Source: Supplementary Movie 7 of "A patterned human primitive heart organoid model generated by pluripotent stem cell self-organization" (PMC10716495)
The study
The authors grow heart organoids from human pluripotent stem cells (by default the induced pluripotent line iPSC-L1) and, from day 20 to day 30, compare four culture media: control (RPMI/B27), MM, EMM1 and EMM2/1. They test what each medium does to the organoids' cells, metabolism, electrical function and structure.

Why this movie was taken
It is one of four matching calcium recordings, one per medium. This one is a live day 30 organoid in EMM1: RPMI/B27 with added fatty acids, L-carnitine, T3 hormone and ascorbic acid, and glucose lowered to 4 mM. The dye is Fluo-4, which enters cells and fluoresces more brightly when calcium rises; the paper uses it to follow individual cardiomyocytes inside organoids. Single panel, 100X magnification. The purple-to-yellow colours appear to be a false-colour intensity scale (dark = low, yellow = high); this is not stated. No clock, frame interval or scale bar is given. The file has 1000 frames.

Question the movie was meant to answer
How does the calcium signal in the cells of this organoid behave over time, and where?

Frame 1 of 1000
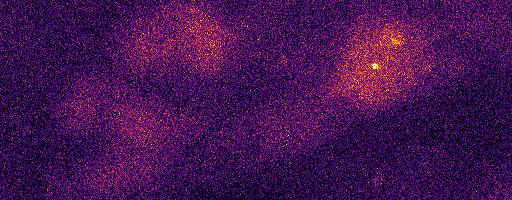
The system is a living day 30 human heart organoid, in which cardiomyocytes should set their beat through calcium. In heart muscle generally, an action potential opens L-type channels, the entering calcium triggers ryanodine receptors to release much more from the sarcoplasmic reticulum, and the myofilaments contract. SERCA and the sodium-calcium exchanger then clear the cytosol so the cell relaxes, and gap junctions pass the excitation to neighbours. Fluo-4 reports the cytosolic calcium in this cycle. EMM1 pushes the cells toward fatty acid use and supplies T3, which in other work promotes maturation of calcium handling, so the recording tests how regular, fast and shared the transients are.

At this moment most cells hold a low signal, which fits the resting phase between beats, although one frame cannot separate rest from a weak or decaying transient. A few broad, soft-edged patches, probably single cells or small clusters partly out of focus, stand just above the background. One cell is clearly brighter and contains two small intense spots, perhaps dye trapped in organelles or a calcium-rich store. Its brightness could mean higher calcium, but uneven dye loading or depth would look the same; only change over time will tell.

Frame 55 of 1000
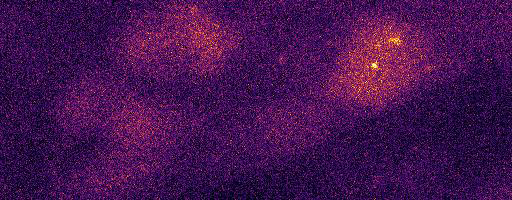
The cardiomyocytes fired one shared calcium transient and then largely cleared it. Fluo-4 first faded in every patch until about frame 28, so the earlier idea of rest was wrong: the recording opened on the tail of a previous transient. By frame 37 all the patches had brightened together, including an elongated region joining the brightest cell that was barely visible before. The rise took about six frames, peaking near 39, while the fall was still unfinished sixteen frames later. This fits fast release from the sarcoplasmic reticulum followed by slower removal through SERCA and the exchanger. The shared timing suggests gap-junction coupling, though a wave faster than the frame interval would be missed.

The two intense spots persist through the trough, favouring trapped dye or another bright inclusion. They start to shift by frame 37, are displaced most sideways near 41 and in the component across it near 45, and return by 55. Contraction therefore begins while calcium is still rising, but its maximum lags the calcium peak by only a few frames, as expected if force follows calcium binding. Frame 55 resembles frame 1, hinting at a cycle near 54 frames.

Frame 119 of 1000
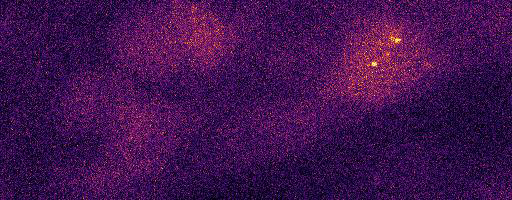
The cardiomyocytes completed another shared beat. They first finished clearing calcium from the previous one, with Fluo-4 sinking to a low plateau by frames 76-87. By frame 98 every patch had brightened strongly, including the elongated region beside the brightest cell and another cell across the dark gap that is nearly invisible at rest. One excitation therefore probably reaches all these cells, though their firing order remains unresolved.

Most of the signal is lost by frame 108, and a small remainder fades more slowly toward 119. This suggests vigorous early removal, probably mainly by SERCA, then a slower tail as fluxes and calcium leaving buffers and dye approach balance. Motion through focus could exaggerate the early drop.

The intense spots are displaced at frame 98 and almost back by 108, so the tissue was contracting while calcium was still high and relaxed as it fell. Frame 108 resembles 55, and the two upstrokes are 53.5 frames apart, supporting a regular cycle, although the unknown frame interval prevents conversion to a beating rate.

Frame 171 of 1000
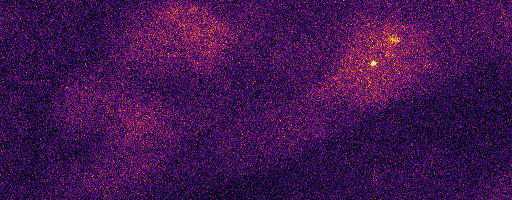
The cardiomyocytes fired a third shared beat, and contraction reached its full extent after calcium had peaked. Fluo-4 sank to its resting low by frame 136, then rose everywhere within nine frames, lighting the cell across the dark gap as well. Near this peak the brightest cell and the elongated region form one continuous tapering body, so they may be a single stretched cardiomyocyte or tightly abutting cells.

At frame 145, when calcium is at its peak, the intense spots have already made more than half of their sideways shift but little of the component across it. The sideways part is greatest near 147 and the other near 150, while calcium is already falling; by 154 they are returning sideways and by 162 almost home. That fits a short lag as calcium binds troponin and crossbridges build force before relaxing.

By 154 the elongated region has lost relatively more signal than the brightest cell. Calcium removal may differ locally, but thinness or motion out of focus could do the same. Frame 171 nearly repeats 119, and the upstroke comes about 54 frames after the last, so the pacing remains regular.

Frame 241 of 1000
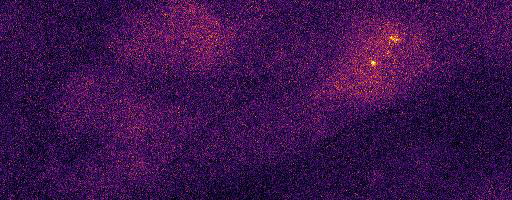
The cardiomyocytes completed a fourth shared beat and are back at low calcium. Fluo-4 was still at its resting low at frame 194, and by 206 it was high in every patch, including the cell across the dark gap, although already past its peak near 200. This fits the cycle of about 53 frames and the same excitation reaching all of them. Most of the signal is gone by 218 and the rest fades slowly to 241, repeating the fast-then-slow clearance. No extra transient shows between beats.

At frame 206 both intense spots have moved together toward the elongated region, and they are nearly home by 218. They do not draw closer, so the cell body is mostly carried along rather than visibly shortening between them. The elongated region, the lower-left cells and the cell across the dark gap shift the same broad way, so the pull probably comes from contraction of the surrounding or deeper muscle rather than from the elongated region alone.

The brightest cell stays above its neighbours even at rest, which could be heavier dye loading, better focus or higher diastolic calcium.

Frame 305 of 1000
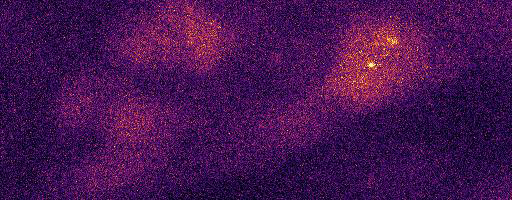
The cardiomyocytes fired two more shared beats, and the second came early. Fluo-4 rose in every patch by frame 252, on the schedule of about 53 frames, then decayed toward a low by 273-284 without quite reaching rest. By 294 calcium was high again everywhere, although that schedule put the next upstroke near 303. The upstroke actually came near 286, only about 37 frames after the last, so the earlier call of regular pacing needs softening.

The cell across the dark gap joined both beats, so the early excitation was shared, probably arising from a common pacemaker source rather than one cell misfiring alone. Measured at its own peak, the early transient rises about 13% less than its neighbours in most patches and about 6% less in the upper left one, and the spots move slightly less sideways. That is what a short interval should do if the sarcoplasmic reticulum has had less time to refill or its ryanodine receptors have not fully recovered; both limit release in cardiomyocyte models [PMC3563653]. A gap in the frames would not by itself weaken the beat. By 305 calcium is falling and the spots are almost home, so contraction is relaxing.

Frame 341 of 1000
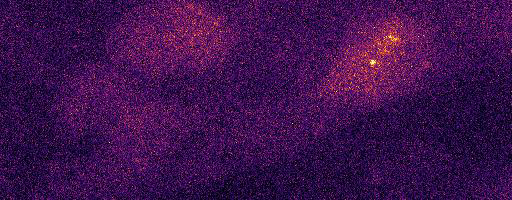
The cardiomyocytes finished clearing calcium from the early beat, and the brightest cell may be starting the next one. Fluo-4 fell fastest just after frame 305, with the elongated region sinking toward background by about 317. The remaining patches faded slowly to a low by 329-335. The intense spots settled home by about 311-317, so relaxation ended while residual calcium was still being removed. The early beat was therefore followed by ordinary clearance, with no sign of lasting calcium overload.

At frame 341 the brightest cell as a whole gains about 6% of a normal rise, the upper left patch perhaps a little, while the lower-left patches and the elongated region stay near their low. The spots have not moved, as expected if calcium release precedes contraction. This is probably the foot of a new upstroke. The diagonal band between the two spots that stands out here also holds small bright inclusions at rest, so it does not show release sites activating unevenly. One noisy frame cannot show that this cell leads its neighbours: it is also the cell where a small rise is easiest to detect.

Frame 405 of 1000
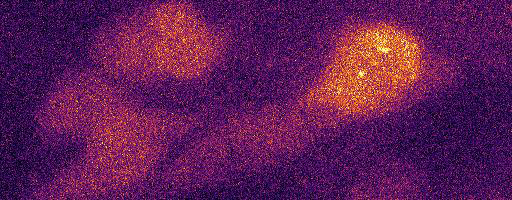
The cardiomyocytes completed the beat that began near frame 341, then fired another. By frame 352 Fluo-4 was high in every patch, including the cell across the dark gap, so frame 341 probably did catch the foot of a shared upstroke, though firing order remains unresolved. Most calcium was gone by 362 and the rest faded slowly to a low at 384-394. The next upstroke came near 396, about 54 frames after the previous one, so the early beat was followed by a return to the original pace rather than sustained acceleration.

The intense spots are displaced about equally at 352 and 405, which fall at nearly the same point of their beats, some nine frames after the upstroke and already past the calcium peak. Only the brightest cell looks clearly brighter at 405; the other patches match. That is a local difference, from slightly different depth or a larger transient in that cell, rather than a stronger beat of the whole tissue.

The left-hand patches shift in much the same direction as the spots, again as expected if surrounding muscle carries all these cells.

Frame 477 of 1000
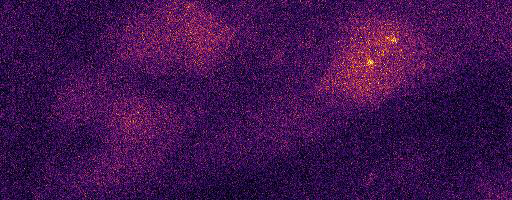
The cardiomyocytes cleared one beat, rested, and fired another shared beat that is now almost over. Fluo-4 had mostly dropped by frame 423 and stayed near its low from 430 to 450, a sustained rest with no extra transient. By 457 every patch was high again, including the elongated region and the cell across the dark gap. The upstroke therefore took at most seven frames, and about 54 frames separated the beats, so the organoid is keeping its original pace after the early beat. At its own peak this transient is as large as the last one in the brightest cell, so calcium release is being sustained from beat to beat.

At 463 much of the calcium signal is gone, yet both intense spots remain well displaced; they are nearly home by 470. Displacement thus outlasts the calcium peak. Both spots recover sideways displacement before the component across it, probably because surrounding muscle bundles pull in different directions and relax at different times. At 477 calcium remains slightly above rest, still in its slow tail.

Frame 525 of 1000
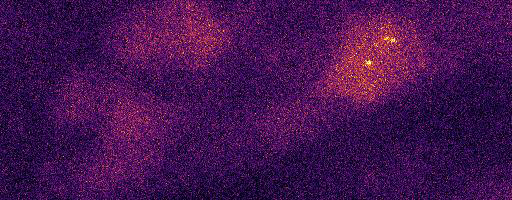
The cardiomyocytes finished clearing one beat, rested, and fired another shared one that is now in its slow tail. Fluo-4 sank to its low by frames 493-501, then by 509 was high in every patch, including the cell across the dark gap. This upstroke came about 54 frames after the last, so the early beat still looks like an isolated departure from an otherwise steady pace.

At 509 the elongated region carries calcium from the brightest cell nearly to the lower-left patches, so it could be a muscle strand bridging them, although contact is not resolved. By 517 it has again lost relatively more signal than the brightest cell. That difference now recurs, but faster removal and loss of focus remain indistinguishable.

At 509 both intense spots are at their full sideways shift, while the component across it is still growing and reaches its maximum near 513. By 517 they have recovered more than half of the sideways shift, but the second component has only begun to return. The second component therefore lags at both ends of the beat, repeating the sequence at 463, so this is probably a stable feature of how the tissue is loaded.

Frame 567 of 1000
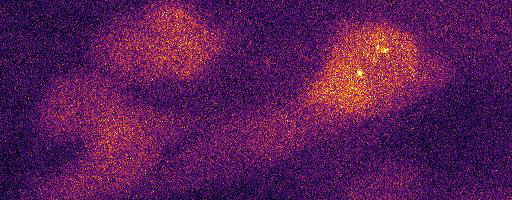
The cardiomyocytes finished clearing calcium, rested, and fired another shared beat that is now past its peak. Fluo-4 sank slowly to its low by frames 546-553, then by 560 was high in every patch, including the cell across the dark gap. The upstroke came about 54 frames after the last one, so the steady pace holds, and the strong peak shows that release is sustained.

Around 560, with calcium near its peak, the intense spots are part-way through their sideways shift, up to about 70% of it, with little of the component across it; that component is at its fullest by 567, while calcium falls and the sideways part is already returning. The sideways pull therefore develops first, just as it recovered first in earlier beats. Probably two differently oriented muscle groups contract at staggered times, though a slow mechanical recoil could also delay the second component.

At peak, the elongated region runs alongside the lower-left cells with a narrow dim gap between them, which weakens my idea of a bridging strand. It again dims relatively more than the brightest cell.

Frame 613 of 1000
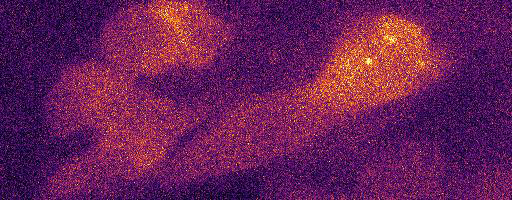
The cardiomyocytes finished their beat, rested, and released calcium again, and frame 613 catches them with calcium high but almost no contraction. Fluo-4 dropped steeply by frame 575 and sank slowly to its low by 598-605. By 613 it was high in every patch, including the cell across the dark gap, so the upstroke took at most eight frames and came 45-60 frames after the last.

At 613 both intense spots still sit almost at their resting positions. This is the clearest view yet of release preceding force, while calcium is probably only beginning to engage the myofilaments.

The elongated region goes from near background to strongly lit without comparable displacement, so its brightening mainly reports calcium rather than motion into focus. Its faster dimming later in the beat, when the tissue moves, remains ambiguous. A narrow dim line still separates it from the lower-left cells, favouring neighbours over one continuous strand.

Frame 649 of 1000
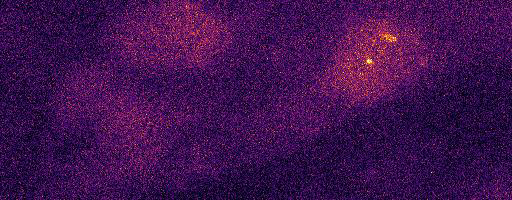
The cardiomyocytes contracted, relaxed and cleared the calcium released at frame 613, and they are now resting. Calcium was still rising at 613: every patch peaks near 615-617 and is falling by 619, while the intense spots move far in both directions. By 619 the elongated region is back to its level at 613 whereas the brightest cell is still above it, so the brightest cell peaks slightly later and holds its signal longer. Local clearance may differ, or contraction may thicken the brightest cell or change its focus.

Calcium then falls steeply in every patch by 625-631, and only a slight fade follows to 649. At 625 the spots have recovered about half their sideways shift but little of the component across it; by 631 both are nearly home. The two-stage relaxation thus repeats, and mechanical recovery is essentially complete before the slow calcium tail ends. The spots keep nearly constant separation, again suggesting the cell body is mostly carried along. No extra transient appears during rest, and the next beat is not yet due at the usual pace.

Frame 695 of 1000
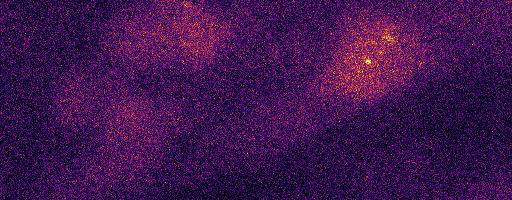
The cardiomyocytes rested, fired another shared beat, and are now in its slow calcium tail. Fluo-4 drifted to its low by frames 657-664 with the intense spots still, so no extra release is visible. By 672 every patch was high, including the cell across the dark gap. This upstroke came 51-67 frames after the last, consistent with the usual pace, and the strong peak suggests the sarcoplasmic reticulum still refills well.

At 672 the brightest cell is most intense around its upper spot, but by 680 that end has dimmed more than the end facing the elongated region. Calcium may clear unevenly within the cell, although the tissue is moving and could shift the upper end in depth.

The spots are well displaced at 672 and by 680 have recovered part of both components, though more of the sideways one. The two-stage relaxation is therefore a matter of degree, less strict than I described. They are nearly home by 687, while calcium remains slightly above rest at 695.

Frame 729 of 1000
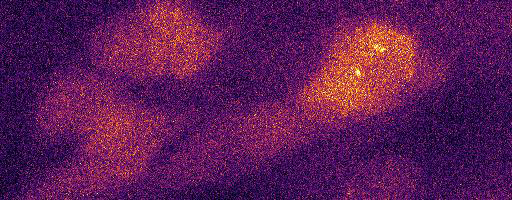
The cardiomyocytes finished clearing one beat, rested, and fired another that is now contracting as calcium falls. Fluo-4 faded slowly to its low by frames 712-718 with the intense spots still and no extra release visible. By 723 every patch was bright, including the cell across the dark gap. The upstroke therefore took at most five frames, the tightest limit yet, as expected when sarcoplasmic reticulum release sites open nearly together. It came about 54 frames after the last, so the usual pace holds.

At 723, with calcium near its peak, both spots have made nearly half of their sideways shift but little of the component across it. By 729 they are well displaced in both directions, although calcium has already dropped in every patch. This supports full contraction trailing calcium and the sideways pull developing first, probably as differently oriented muscle takes up load at different times. The upper left patch also shifts across between 723 and 729, so the later component is shared by neighbouring tissue.

The elongated region again dims relatively more than the brightest cell, still without separating local clearance from motion out of focus.

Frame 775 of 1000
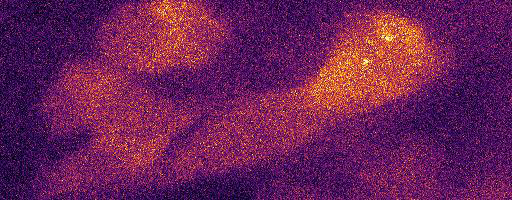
The cardiomyocytes relaxed, cleared their calcium, rested, and have just released it again, with contraction barely started. Fluo-4 fell steeply by frame 737, then sank slowly to its low by 760-767, with no extra release visible. Both intense spots were nearly home at 737 and settled by 744, so the tissue again finished relaxing before the slow calcium tail ended.

By 775 every patch is high, including the cell across the dark gap. The upstroke took at most eight frames and came 44-57 frames after the last, so the early beat near 294 still looks isolated. The spots have moved only slightly, mostly sideways, so calcium is probably only beginning to engage the myofilaments, as at 613.

The elongated region is strongly lit at this early phase, as at 613, yet was already dim at 729 once the tissue had moved. It therefore joins the release fully, and its difference from the brightest cell emerges during decline. A dim line still separates it from the lower-left cells.

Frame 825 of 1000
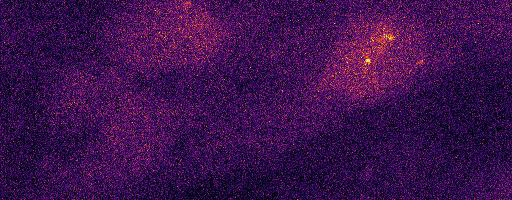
The cardiomyocytes contracted, relaxed and cleared the calcium released at frame 775, and they are now at rest. By 783 Fluo-4 has fallen in every patch while both intense spots have moved far in both directions, so most shortening again follows release. In the brightest cell, the upper end has dimmed slightly more than the end facing the elongated region, as at 680. Uneven clearance along the cell is possible, but it recurs while the tissue is displaced, so a depth shift remains an equal candidate.

By 792 calcium is mostly cleared and the spots are nearly home; they are settled by 800. A slow fade to 817 follows, with no extra release visible.

At 825 every patch is still within the noise of rest, although a beat is due at the usual pace. The slightly brighter diagonal band between the two spots is a lasting texture of this cell at rest, probably small dye-filled inclusions, and does not mark the start of release.

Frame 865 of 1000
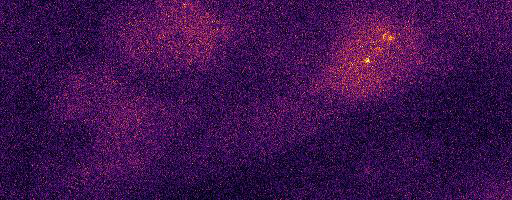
The cardiomyocytes fired another shared beat, contracted, relaxed, and are now in the slow tail of calcium removal. By frame 832 Fluo-4 was high in every patch, including the cell across the dark gap. This upstroke took at most seven frames and came about 54 frames after the last, the usual pace. The diagonal texture near the upper spot is visible again at 858-865, during decay, so it belongs to the cell rather than to a starting beat.

At 832 both intense spots are already well displaced. By 838 calcium is falling and they have recovered some sideways shift while the component across it has grown, so they follow a loop rather than retracing one line. That strengthens the idea of muscle groups pulling at staggered times, though elastic recoil could contribute.

The brightest cell's upper end is bright at 832 despite large displacement, yet by 838 it has lost more of its rise than the opposite end. This slightly favours uneven clearance over a depth shift. The spots are nearly home by 845, before the slow calcium fade to 865.

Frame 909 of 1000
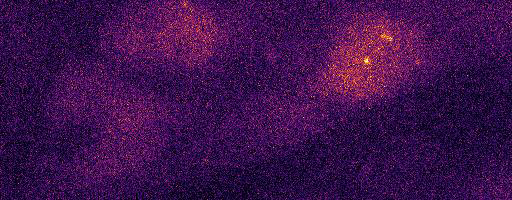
The cardiomyocytes cleared the last of one beat, released calcium together again, contracted, relaxed, and are now in the slow tail. Fluo-4 reached its low at frame 872, and by 880 every patch was bright, including the cell across the dark gap, so the upstroke took at most eight frames. It came about 51 frames after the last, slightly sooner than the usual 54; this could be mild pacemaker variation, but a single lost frame would look the same. The signal is as strong as in neighbouring beats, so calcium release was not weakened by it.

At 880 both intense spots have barely moved. By 887 they are far displaced, when the brightest cell is still intense but the elongated region has clearly dimmed. The brightest cell may hold calcium longer, though contraction could thicken it or change its focus.

Its upper end stays bright at 887 despite this large displacement, which argues against depth shift alone for the later dimming there, but at 894 the two ends look nearly even, so local uneven clearance remains weakly supported. The spots have recovered more sideways shift than the other component by 894 and are nearly home by 902, while calcium is still settling.

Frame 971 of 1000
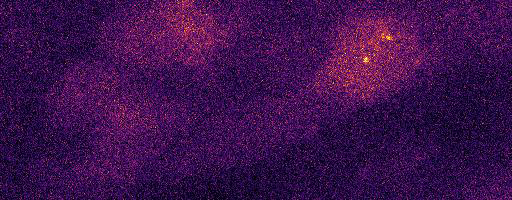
The cardiomyocytes finished clearing one beat, fired another together, relaxed, and are resting again or nearly so. Fluo-4 sank slowly to its low by frame 930 with the intense spots still, then by 940 was high in every patch, including the cell across the dark gap. This upstroke came about 53 frames after the last, the usual pace, and the strong peak shows release is still vigorous late in the recording.

At 940 both spots are already far displaced and calcium is past its peak. The elongated region is still lit but has lost roughly a third of its rise, against about a quarter or less in the brightest cell, so its earlier fading recurs here too. Because this happens while the tissue is displaced, faster local removal and a change of depth remain hard to tell apart.

By 950 calcium has fallen steeply and most of both displacement components is recovered, so this beat does not show which relaxes first. The spots are home by 961. Little fades from there to 971, and no extra release is visible.

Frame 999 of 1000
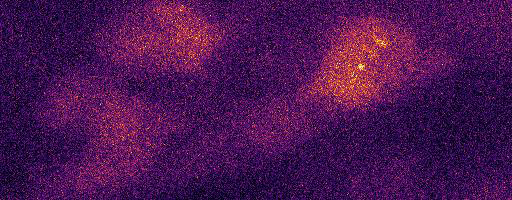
The cardiomyocytes fired a last shared beat, and the recording ends as calcium clears and the muscle relaxes. At frame 985 Fluo-4 has made about 40% of its rise in every main patch at once, including the elongated region and the cell across the dark gap, while the intense spots have barely moved. No leading cell is visible, which fits tight gap-junction coupling; a wave crossing the field well within one frame remains possible. Calcium is still higher at 990, so my earlier limits on the upstroke bound its onset to a high signal, not necessarily the full time to peak.

At 990 the spots have made most of their sideways shift but less of the other component, which catches up by 994 as calcium falls. By 999 the sideways part has recovered more, again suggesting staggered muscle pulls. The elongated region dims early, leaving a faint rounded patch beside the brightest cell, so it may contain more than one cell.

The onset came about 54 frames after the last. Overall, the beats are shared and mostly regular, with one clear early beat. Transient size fell slowly across the recording, by roughly 10% in most patches, which dye bleaching could explain as well as weaker release.

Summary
The cardiomyocytes in this organoid work as one coupled muscle. In each beat calcium rises abruptly, within about six frames, probably by L-type entry triggering sarcoplasmic reticulum release. The myofilaments then pull, and calcium falls steeply before a slow tail, as expected from SERCA and the sodium-calcium exchanger. Other work shows that human iPSC-derived cardiomyocytes need L-type entry, ryanodine-receptor release and SERCA for such transients [PMC3069979]. The recording holds 19 upstrokes, from about frame 35 to frame 986. Intervals stay at 51-56 frames, mostly 53-54, except for one of about 37 that ends in an early beat near frame 286. Calcium was already falling at frame 1, on the tail of an unseen beat.

Contraction trails calcium: the intense spots have barely moved at 613, 775 and 985, when Fluo-4 is already rising or high, and are well displaced by 619, 783 and 994. Sideways movement peaks about 5 frames and the component across it about 9 frames after the upstroke, against 3-4 frames for calcium. The spots are usually home before the calcium tail ends. Release stays vigorous to the end, but transient size falls slowly, by about 7-19% depending on the patch. The matching recordings in the other three media also decline, so dye bleaching is a likely cause; weaker release is not excluded. The missing frame interval prevents conversion to beats per minute.

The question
Calcium rises and falls repeatedly and almost regularly in every visible patch: the brightest cell, the elongated region, the left-hand patches and the dimmer cell across the dark gap. Rest (about 76-87, 430-450 and 760-767) and shared activation (98, 457 and 775) show this, and no extra release appears between beats in any patch.

The movie answers the question well for rhythm, fast rise, slower fall and shared activation. Firing order is not resolved: at frames 773 and 985 all main patches have made about the same 40% of their rise, so any wave crosses the field in well under a frame. Absolute calcium and rates in seconds cannot be judged. Nor can an EMM1 effect: the control, MM and EMM2/1 recordings show fewer beats in the same number of frames (14, 16 and 11), but each is one organoid and their frame intervals are unknown.

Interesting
The early beat near frame 286 was followed by an interval of about 56 frames, with no full compensatory pause, which would need about 71. The pacemaker may have been reset, or may itself have fired early. Its calcium rise was about 13% smaller in most patches and its sideways movement slightly smaller, and the next beat was back to usual size. That fits incomplete refilling of the sarcoplasmic reticulum or recovery of its ryanodine receptors, both of which limit release in cardiomyocyte models [PMC3563653]. It also makes lost frames an unlikely sole explanation. Confidence is high for the timing and moderate for a true early beat; its origin is unknown. Timestamped optical mapping with premature pacing would test it.

The elongated region loses its signal sooner than the brightest cell, falling to half about 10 frames after the upstroke rather than 11-12 when both are followed as they move. It is not unique: the cell across the dark gap is about as quick. The brightest cell is simply among the slowest. These cells may clear calcium faster or be different cardiomyocyte types. Confidence is moderate for the pattern and low for the cause, since depth changes during contraction contribute. Recording with a contraction blocker and a ratiometric indicator, then staining for SERCA2a and for atrial and ventricular myosin light chains, would help.

The intense spots follow a loop in every beat: sideways movement leads, and the other component follows some four frames later. Most visible patches move in the same general direction, so the tissue is carried as a unit. Differently oriented muscle may pull at staggered times. Confidence is high for the loop and low for the explanation, because elastic recoil could produce it. Fast volumetric imaging with labelled sarcomeres would distinguish them.

